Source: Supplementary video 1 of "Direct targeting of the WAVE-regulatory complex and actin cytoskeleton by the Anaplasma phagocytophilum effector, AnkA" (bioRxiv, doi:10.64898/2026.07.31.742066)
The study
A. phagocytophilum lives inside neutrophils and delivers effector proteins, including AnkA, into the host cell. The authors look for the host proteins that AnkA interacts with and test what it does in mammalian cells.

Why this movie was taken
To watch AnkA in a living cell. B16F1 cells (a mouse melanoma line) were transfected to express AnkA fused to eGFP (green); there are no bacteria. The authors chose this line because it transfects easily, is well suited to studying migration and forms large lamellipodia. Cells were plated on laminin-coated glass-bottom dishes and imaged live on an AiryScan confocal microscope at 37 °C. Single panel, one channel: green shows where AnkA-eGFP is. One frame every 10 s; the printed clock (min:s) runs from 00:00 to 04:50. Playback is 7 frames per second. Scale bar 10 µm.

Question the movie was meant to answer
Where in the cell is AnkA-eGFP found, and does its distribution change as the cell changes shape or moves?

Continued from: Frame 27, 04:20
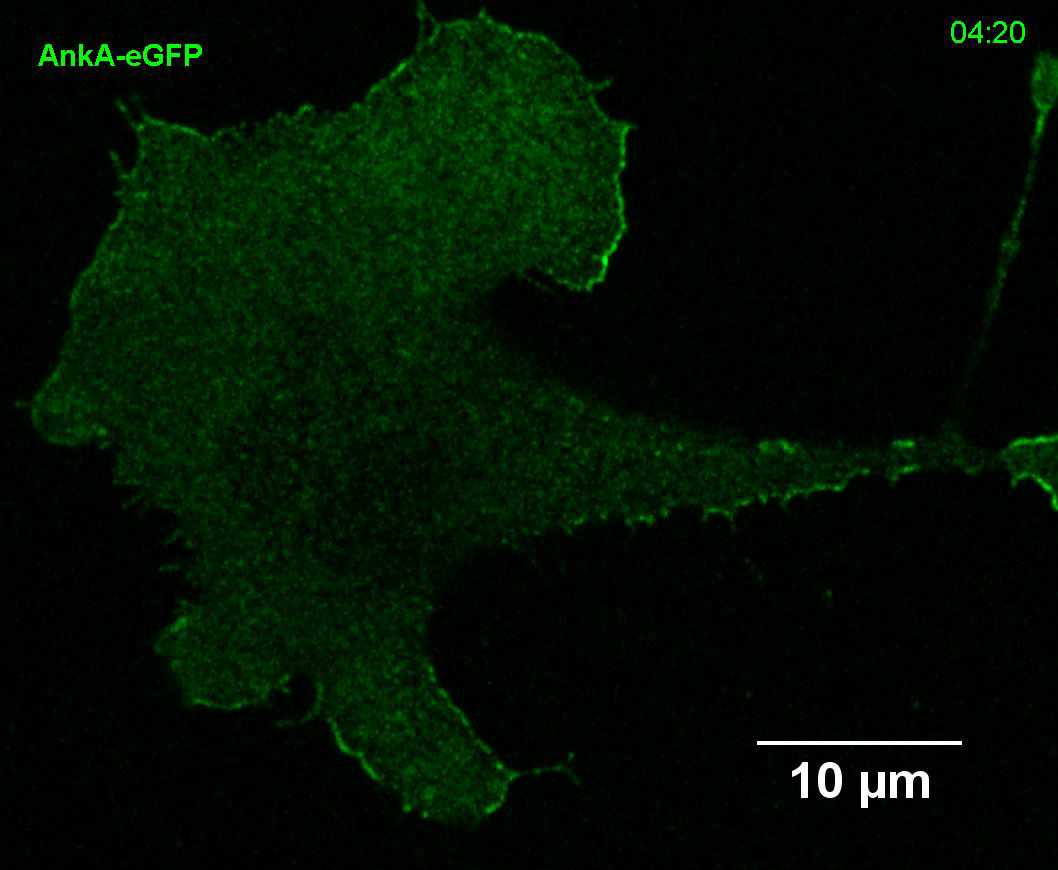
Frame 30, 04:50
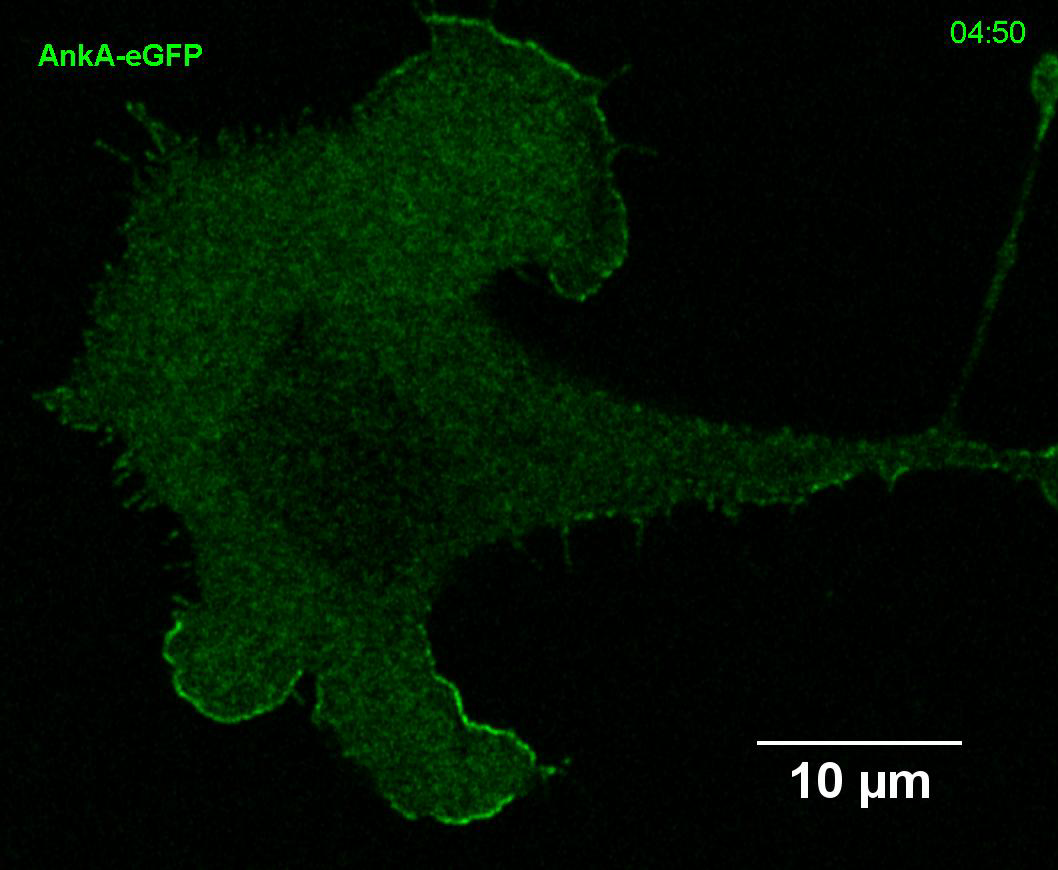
The cell gives up its main front and concentrates protrusion at its base and top, with AnkA following. The main front lost most of its continuous line by 04:30 and withdrew about 1–2 µm, leaving spikes where contraction and retrograde flow probably outpaced actin assembly. The lower lobe rounded outward by roughly 0.7 µm as its line became continuous, and the top regained a smooth AnkA rim.

The basal protrusion switched sides. Its AnkA-lined inner flank advanced about 1.5 µm by 04:40, so that edge probably had just restarted at 04:20, then drew back and lost AnkA within 10 s. The opposite flank pushed out nearly 2 µm with a strong line, overtaking the base of a spike.

The trailing process lost arcs and its distant flare shrank, though a slightly higher focal plane may contribute. Overall, AnkA follows shifting protrusive edges, fitting reversible recruitment to a tip component such as WAVE or Ena/VASP; partner identity, causation and membrane folding remain untested here.

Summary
Lamellipodia extend when Rac-activated WAVE drives Arp2/3 to build branched actin against the membrane, while retrograde flow and contraction pull the edge back. AnkA-eGFP, diffuse in the cytoplasm, forms a thin line along the outer edge of this B16F1 cell's lamellipodia, which shift from place to place. The broad front carried a nearly continuous line at 00:00 and had advanced several micrometres by 02:20, at about 3–4 µm/min in its active spells; the nucleus followed, moving about 5 µm between 00:50 and 04:00. Around 01:50–02:20, two stretches lost AnkA, fell back by 1 µm or more and at least partly rebuilt. By 03:40 the lower front had withdrawn without its line while the top and lobes extended with theirs. The lower front recovered by 04:10, but most of the main front was withdrawn and spiky by 04:50, while the basal lobes and top kept AnkA rims. AnkA probably joins a reversible tip assembly, most likely the WAVE complex through Abi-1. The whole-rim dimming at 00:50 was probably a focal shift.

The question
Yes for location; its distribution also changes with shape. AnkA-eGFP occupies the cytoplasm, is depleted from the nucleus (00:50), and concentrates at lamellipodial edges (00:00, 02:20). Smooth, extending lobes gain a line and withdrawing spiky edges lose it, even within one frame (03:40, 04:50). Short arcs on the trailing process show that it is not confined to the front. The match is imperfect: stalled edges kept AnkA for at least 20 s after 03:20. The cell dims by about a third over the movie, probably through bleaching, but this cannot explain local loss: at 04:50 the main front is no brighter than the cytoplasm beside it, while rims at the base and top are about twice as bright. The authors report that eGFP alone stays cytoplasmic, which makes membrane folding a weak explanation. One cell without an actin marker leaves any effect on protrusion unresolved.

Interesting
1. AnkA's likeliest tip partner is WAVE. Earlier work found that AnkA binds Abi-1 (cited in PMC13293403), a WAVE-complex subunit, and Abi1-mCherry in the companion movie marks the same thin rim, which also breaks and re-forms within 10 s. Abi also binds Ena/VASP (PMC4165403), so shared localisation does not exclude it, although AnkA's exposed spikes lack consistent bright tips (02:20, 04:50). AnkA is also reported to interact with α-actinin-4, gelsolin and actin and to colocalise with cortical F-actin (PMC13293403). Moderate confidence; test in WAVE-complex and Ena/VASP knockout cells and with Abi-1-binding mutants.

2. Three times (shoulder 00:30, front 01:50, basal flank 03:30) AnkA left a stretch that turned into a faint, blurred wedge before a sharp edge re-formed further back. Tip-complex loss may precede collapse, or the edge may have lifted out of focus. Low confidence in the order; test with one-second TIRF imaging alongside membrane and actin markers, cross-correlating AnkA with edge velocity.

3. AnkA is depleted from the nucleus (00:50), although eGFP-AnkA enters nuclei of uninfected HEK293 cells (PMC9204287). An eGFP tag or absence of infection alone therefore cannot explain its exclusion; tag position, cell type, expression level or retention by a cytoplasmic partner could. Others find most AnkA at the cell periphery (PMC13293403). Depletion is clear in this cell, its cause unknown; test the same construct in both cell types, with and without export inhibition.

